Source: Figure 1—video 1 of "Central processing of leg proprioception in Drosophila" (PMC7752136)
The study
The authors examine neurons in the ventral nerve cord (VNC) of adult Drosophila that may receive signals from the femoral chordotonal organ, a leg proprioceptor with claw, hook and club sensory subtypes. They use calcium imaging, patch-clamp recording and optogenetics.

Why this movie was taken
It shows example two-photon recordings from three central cell types, 13Bα, 9Aα and 10Bα, each labelled by a split-Gal4 line driving GCaMP6f (brighter when calcium rises). In live, tethered females a magnet moves a pin glued to the front-leg tibia (femur glued down); a piezo vibrates it. After a title card, the one data layout seen (10Bα; others presumably similar) has, left, still confocal VNC images: blue neuropil (nc82), magenta sensory axons, green central neurons, dashed box for the recording region. Right: grey GCaMP6f image of that region, stimulus label (here 800 Hz, 0.9 µm vibration), blue ΔF/F trace; scale bars 25% ΔF/F and 10 s. Imaging was at 8.01 Hz; playback speed and spatial scale are not given.

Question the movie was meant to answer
Does calcium in each cell type change when the tibia is moved or vibrated, and if so, when and how?

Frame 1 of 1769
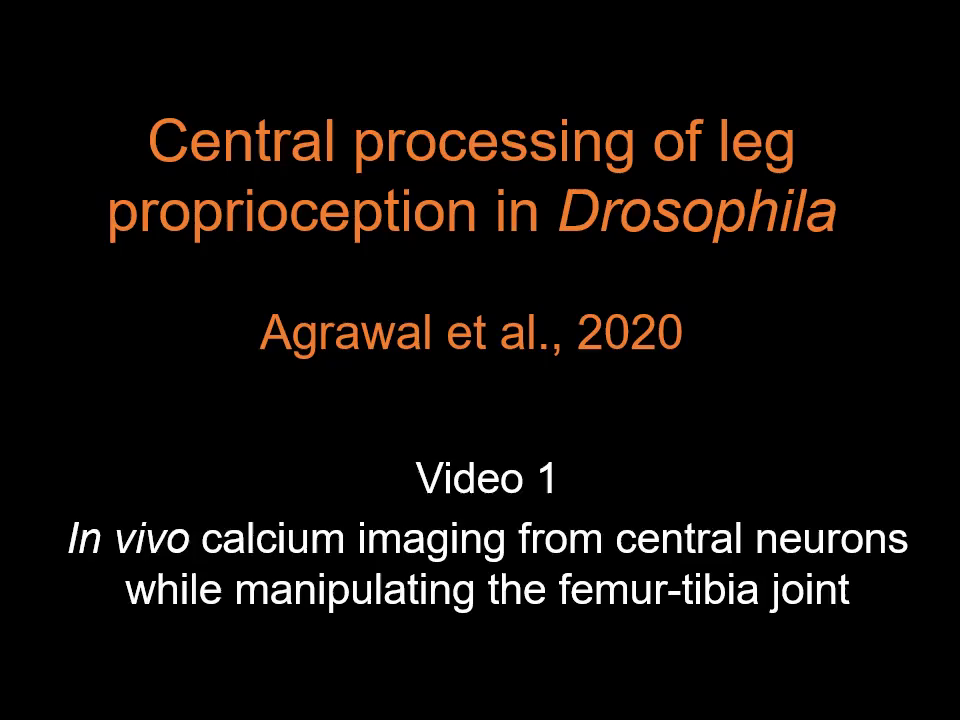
The fly senses its femur-tibia joint through the femoral chordotonal organ, a cluster of stretch-sensitive neurons inside the femur. When the tibia moves, it pulls on these cells, which open mechanosensitive channels and send spikes along their axons into the leg neuropil of the ventral nerve cord. Earlier recordings showed a division of labour: claw neurons report joint angle, hook neurons report movement in one direction, and club neurons report movement in either direction as well as vibration. Central neurons can keep these channels separate or combine them, providing signals that could adjust leg posture and stepping or detect vibration of the ground.

The experiment tests three candidate recipients, 13Bα, 9Aα and 10Bα. Because the magnet sets the tibia's position in a tethered fly, a GCaMP6f rise that lasts while the joint is held would suggest position coding, a brief rise would suggest movement coding, and a rise during piezo vibration would suggest club-like input. Calcium follows spiking only indirectly and slowly, and inhibition may barely show.

The state of these neurons is not yet known: this frame is a title card announcing in vivo calcium imaging during joint manipulation, with no tissue or trace, so it gives no baseline.

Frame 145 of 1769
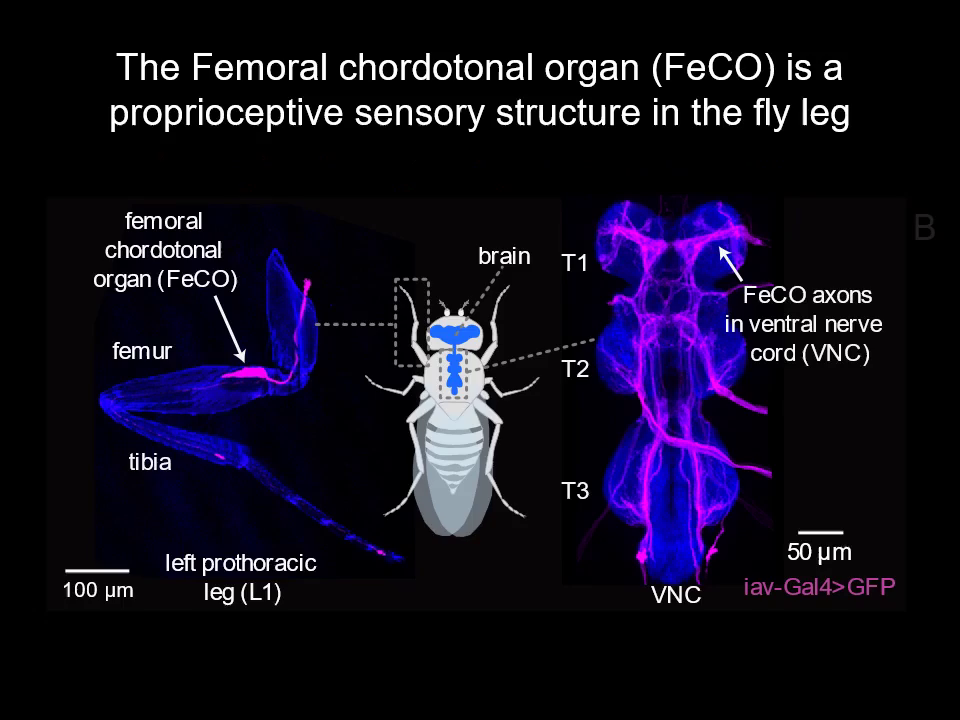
The fly's leg proprioceptors feed straight into the central nervous system, and this still anatomy panel maps that route. GFP driven by iav-Gal4, which labels chordotonal neurons, marks a compact cluster in the proximal femur, well away from the femur-tibia joint it monitors. From other work, tendons carry tibia movement back to these cells. Their axons leave the femur toward the body as one bundle.

In the ventral nerve cord, labelled axons enter the T1, T2 and T3 neuromeres, branching within the leg neuropils and running between segments. Each segment could therefore use its own leg's signals for local control, while the long tracts could carry information to other segments or the brain. Because iav is expressed in chordotonal neurons generally, the small spots farther down the leg, and some of the cord axons, probably belong to other organs.

GFP here reports where the cells are, not their activity, and claw, hook and club axons are not distinguished. The responses of the central neurons remain unseen.

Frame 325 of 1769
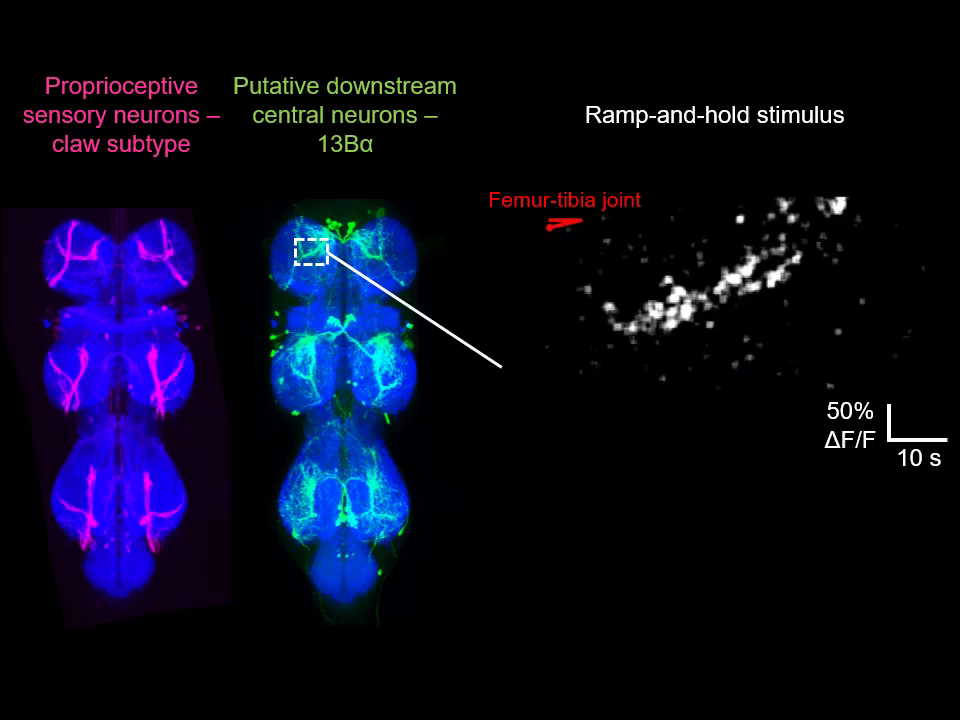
13Bα neurons are placed to receive joint-angle signals: in each thoracic neuromere, their fine branches fill leg neuropil close to where claw axons run in the neighbouring map, with processes crossing the midline most clearly in T2 and T3. The two cell types appear in separate cords, so this shared territory makes contact plausible without showing synapses. In other work, the 13B lineage is GABAergic, so these cells probably turn claw input into inhibition, perhaps of neurons controlling the same leg.

The first functional recording, in front-leg neuropil, now begins with the femur-tibia joint strongly flexed. A band of 13Bα neurites is visible by GCaMP6f, but with no trace yet, its brightness cannot be read as activity; it may reflect resting calcium and indicator level. Claw subsets prefer flexion or extension, so the coming ramps and holds can test which angle these neurons follow and whether their calcium persists when movement stops.

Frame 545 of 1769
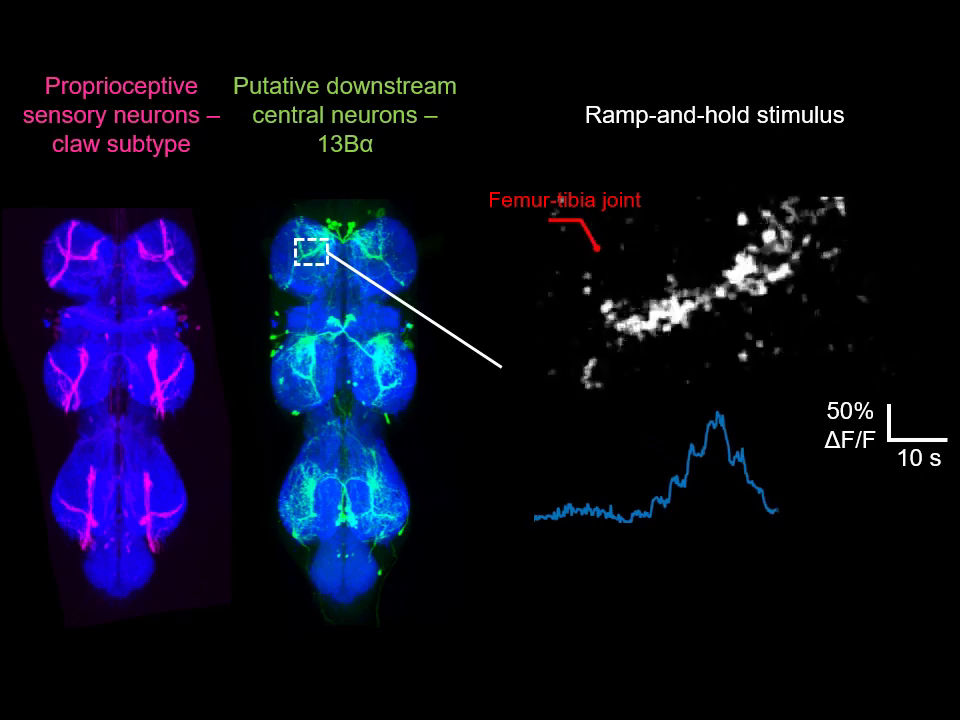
13Bα neurons behave as detectors of an extended leg: their calcium stays near baseline while the joint moves from full flexion to just past a right angle, then climbs in steps as the tibia extends further. GCaMP6f peaks at roughly 150% ΔF/F, then falls back as the joint flexes again, nearly to baseline at about 120°. The whole band of neurites brightens together, including a lateral branch barely visible at rest, which supports reading the earlier signal as resting fluorescence.

Calcium is high for several seconds around full extension and is similar when about the same extended angle is reached on the way out and back. That favours position coding over a simple movement response, which should also appear during the early ramps. Small dips after the upward steps may reflect an added movement component or adaptation.

Extension-tuned claw neurons are the likely drive, though this recording cannot show the connection. If 13Bα cells are GABAergic, extension would strengthen their inhibition, perhaps to resist or limit further extension.

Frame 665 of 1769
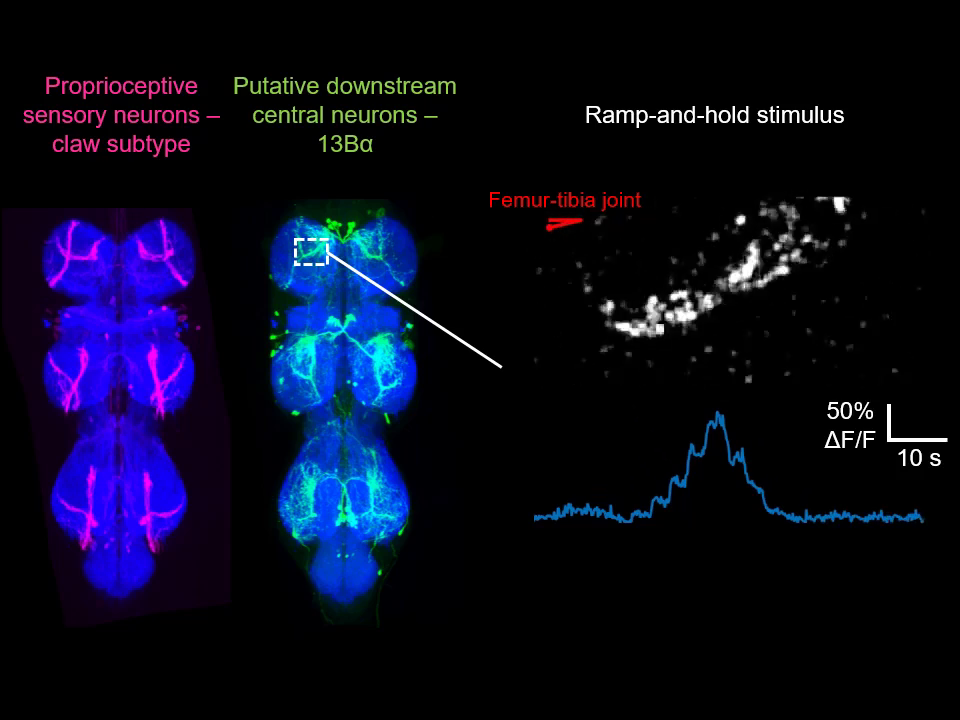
13Bα calcium stays flat as the tibia folds from about 120° back to full flexion, so the return path matches the way out. Over roughly 25 s on the trace's scale, the joint steps down about every 3 s and is then held fully flexed for about 8 s, but ΔF/F settles at baseline and shows no bump with any step. The neurite band keeps only a patchy resting glow.

This strengthens the position-coding reading: movement alone, in either direction, evokes no clear calcium rise while the leg is flexed. Any movement component in the earlier steps must therefore be largely confined to extended angles. Flat calcium does not mean that the cells ignore flexed angles. In a whole-cell recording from the same study, a 13Bα neuron's voltage keeps stepping down through the flexed range, so these cells probably follow angle throughout, while calcium rises only above some level of depolarisation. Loss of extension-tuned claw drive, added inhibition from flexion-tuned input, or both could lower the voltage.

If 13Bα is inhibitory, its output would be weakest in the flexed leg, leaving its targets freer to act.

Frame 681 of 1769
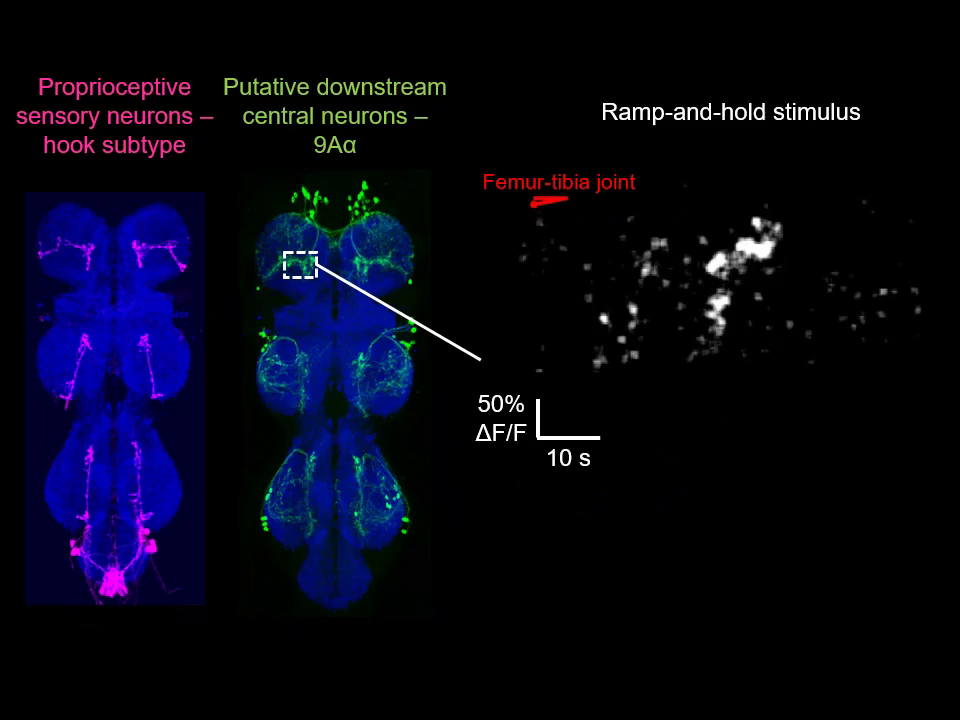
The recording now moves from 13Bα to 9Aα, a candidate recipient of movement-direction signals from hook neurons. The hook axons enter the front-leg neuropil laterally and branch again near the midline, and 9Aα neurites form a similar transverse band with a medial tuft. In T2 and T3, both maps show medial columns running lengthwise. This shared territory makes contact plausible but, across separate cords, shows no synapses. The 9Aα arbors look largely confined to each leg's own neuropil, without the prominent crossing seen in 13Bα, which would suit control of a single leg. In other work the 9A lineage is GABAergic, so these cells are probably inhibitory.

The joint is fully flexed and no trace has begun, so the patchy GCaMP6f glow in the neurites is not yet evidence of activity. If hook input dominates, calcium should rise briefly during movement in one direction and decay during holds, unlike the angle-dependent signal of 13Bα.

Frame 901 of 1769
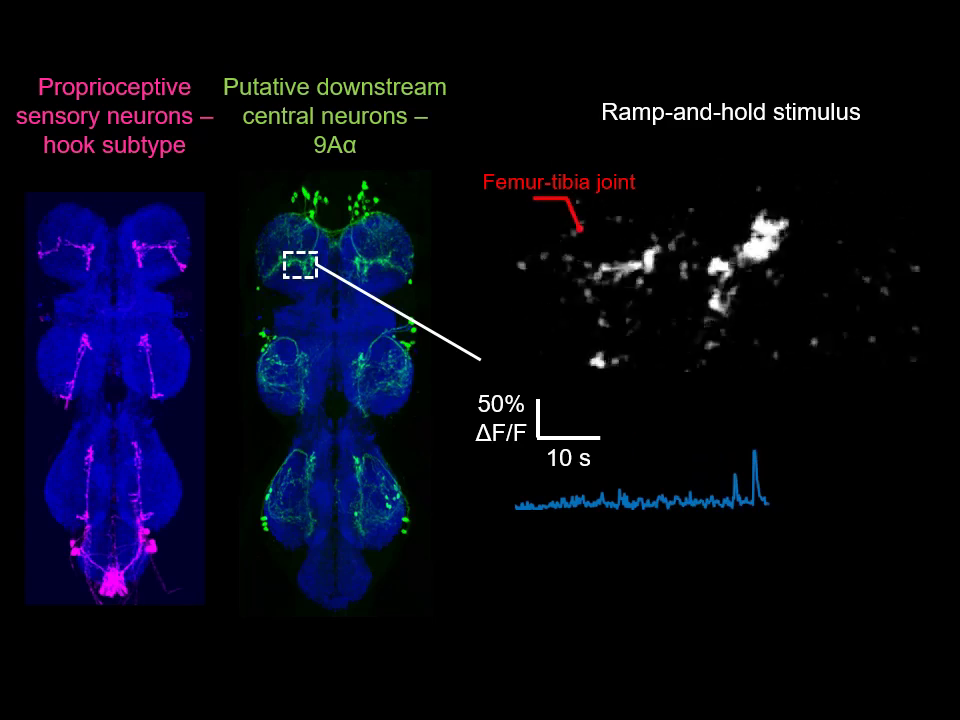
9Aα neurons respond to movement in one direction: their calcium barely leaves baseline as the tibia extends in steps from full flexion to about 155°, then jumps twice as it folds back to about 115°. The first flexion step, only about 6°, evokes nothing. The next two, each about 16°, bring GCaMP6f transients of roughly 35% and then 70% ΔF/F about 3 s apart, and each falls back toward baseline within a second or two. The joint crossed the same angles on the way out with bumps of no more than 15-20%, close to the noise, so angle alone cannot explain them.

This brief, flexion-selective signal contrasts with the lasting extension signal of 13Bα and fits drive from flexion-tuned hook neurons, though the connection is untested here. The selectivity may be less strict than calcium suggests: in whole-cell recordings from the same study, two 9Aα cells also depolarise during extension, mostly less than during flexion. The unequal peaks after steps of similar size suggest that joint angle scales the response. If 9Aα is inhibitory, it would deliver short pulses of inhibition timed to flexion, probably shaping ongoing leg movement rather than holding posture.

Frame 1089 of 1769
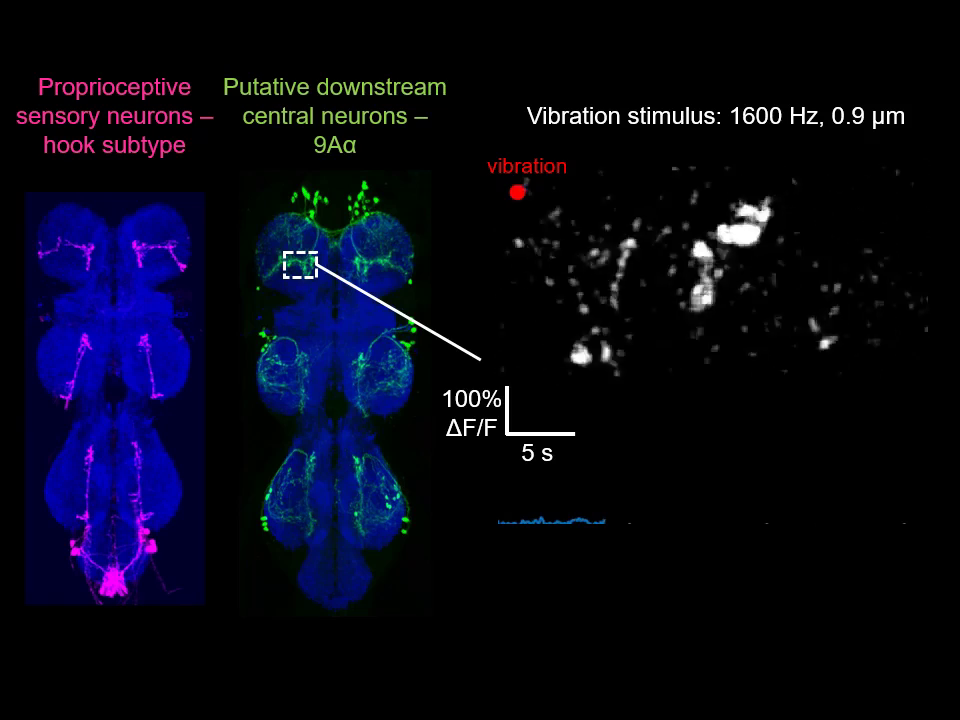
9Aα neurons fire a calcium pulse at every remaining flexion step, so the flexion signal persists across the rest of the joint's range. GCaMP6f jumps about every 3 s and largely decays before the next step. It then settles near baseline while the leg is held fully flexed, which rules out a sustained angle signal like that of 13Bα and strengthens the case for hook-like drive.

Response size depends on more than step size, because the six largest of these steps are all about 18-20°. The next two peaks reach roughly 140% and 125% ΔF/F as the joint folds from about 116° to 77°, then 85-105% nearer full flexion; the last, about 65%, follows a step half as large. This could reflect position-dependent hook recruitment, adaptation over repeated steps or added inhibition; one sweep cannot separate them.

A separate recording now prepares to test 1600 Hz, 0.9 µm vibration. 9Aα calcium shows only small, near-baseline fluctuations for the first 7-8 s, almost all of it before the stimulus, which is only just switching on. This is therefore the resting baseline, and the response to vibration is still unknown. The altered neurite outline probably reflects a shifted focal plane, not activity.

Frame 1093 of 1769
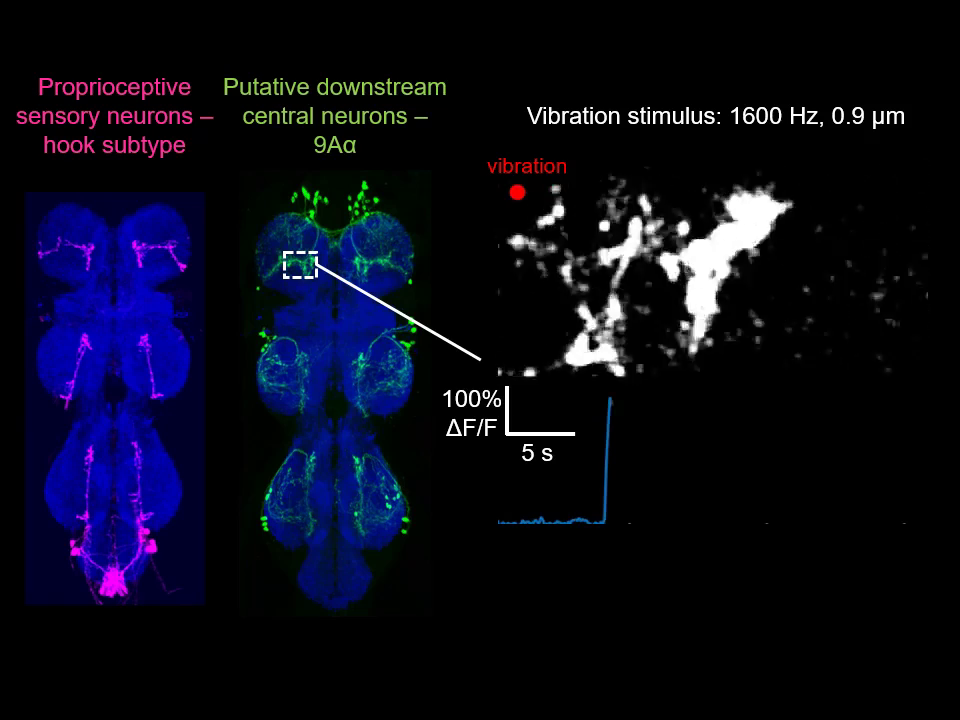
9Aα neurons are strongly excited as the tibia vibrates. Their calcium leaves a flat, roughly 8 s baseline and reaches about 250% ΔF/F in around half a second, still rising or just peaking. The transverse band, its medial tuft and finer branches barely visible at rest all brighten together, so this is activity across the arbor rather than a focus shift. The rise begins as the stimulus marker comes on, with no earlier build-up.

Flexion-tuned hook drive alone now looks insufficient. In other work, club neurons are the only chordotonal subtype that responds to tibia vibration, and both club and flexion-tuned hook axons contact neurons of the 9A lineage (PMC12048489). 9Aα therefore probably pools both channels, directly or through other interneurons. A small flexion as the piezo starts could instead trigger hook input; whether calcium persists during vibration will help decide. If 9Aα is inhibitory, vibration would recruit strong inhibition, perhaps altering leg control when the ground shakes.

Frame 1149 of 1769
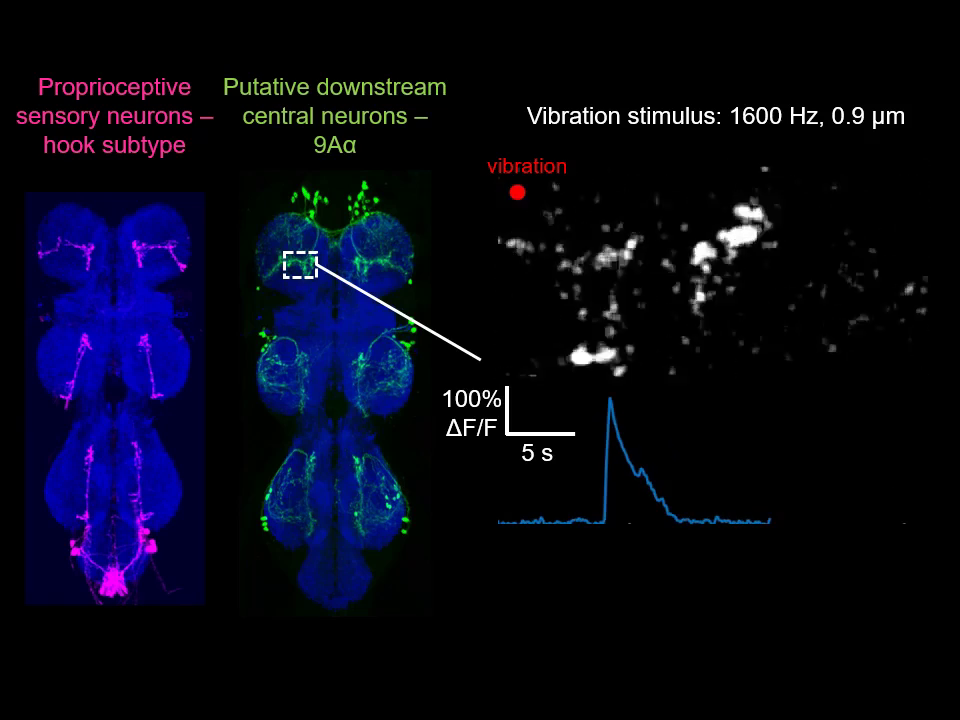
9Aα neurons respond most strongly at vibration onset and then adapt: their calcium peaks at about 260% ΔF/F within half a second and loses more than half of that over the next 2 s while the tibia is still vibrating. A small shoulder follows near 110%. The vibration ends about 4 s after it began, when calcium still stands near 50-60%, and the signal reaches baseline within another second or two. Fine neurites dim along with the main band. The fall outlasts the pulses after flexion steps, so spiking probably continued at a declining rate, although slow clearance of such a large calcium load would also prolong it.

The decline may arise centrally, through synaptic depression, adaptation in 9Aα or recruited inhibition. In a whole-cell recording from the same study, weaker 1600 Hz vibration gives a 9Aα cell a large onset depolarisation that collapses within about a second, then a small plateau until the stimulus ends. Adaptation is therefore present in the voltage, and a brief flexion at piezo onset could explain the peak but not that plateau.

After several quiet seconds, a second vibration is just starting, with calcium barely above baseline. Its response will test whether 9Aα recovers; if these cells are inhibitory, their output would mainly flag the start of vibration.

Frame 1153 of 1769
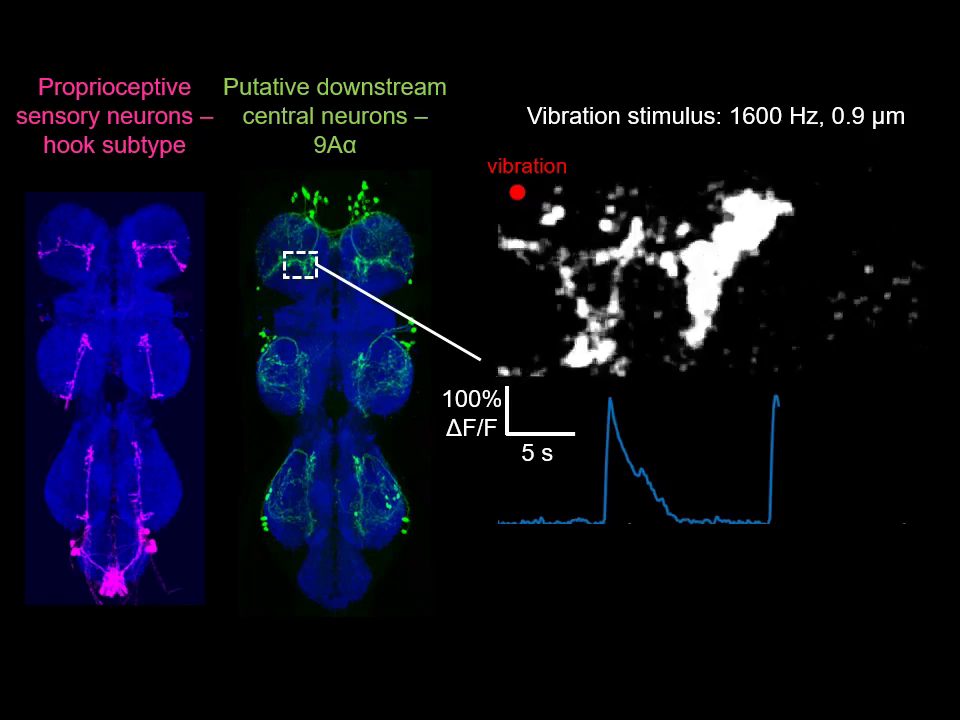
9Aα neurons have recovered fully from the first response: the second vibration drives calcium from baseline to about 270% ΔF/F in roughly 0.4 s, matching or slightly exceeding the first peak. The same transverse band, medial tuft and fine branches light up again, so the stimulus recruits the arbor reproducibly.

The two onsets are about 12 s apart, with 6-7 s of quiet between responses. Whatever caused the earlier decline is therefore reversed within that time; short-term synaptic depression, spike adaptation or inhibition that ends with the stimulus would all fit, while lasting fatigue or indicator bleaching would not.

Calcium has already turned down slightly although the vibration is still on, suggesting that adaptation begins again almost at once. The repeat makes a chance burst of spontaneous activity unlikely, but a small flexion at piezo onset would repeat too, so it does not separate club-like from hook input. If 9Aα is inhibitory, its targets would probably receive a fresh, full-strength pulse at each vibration onset.

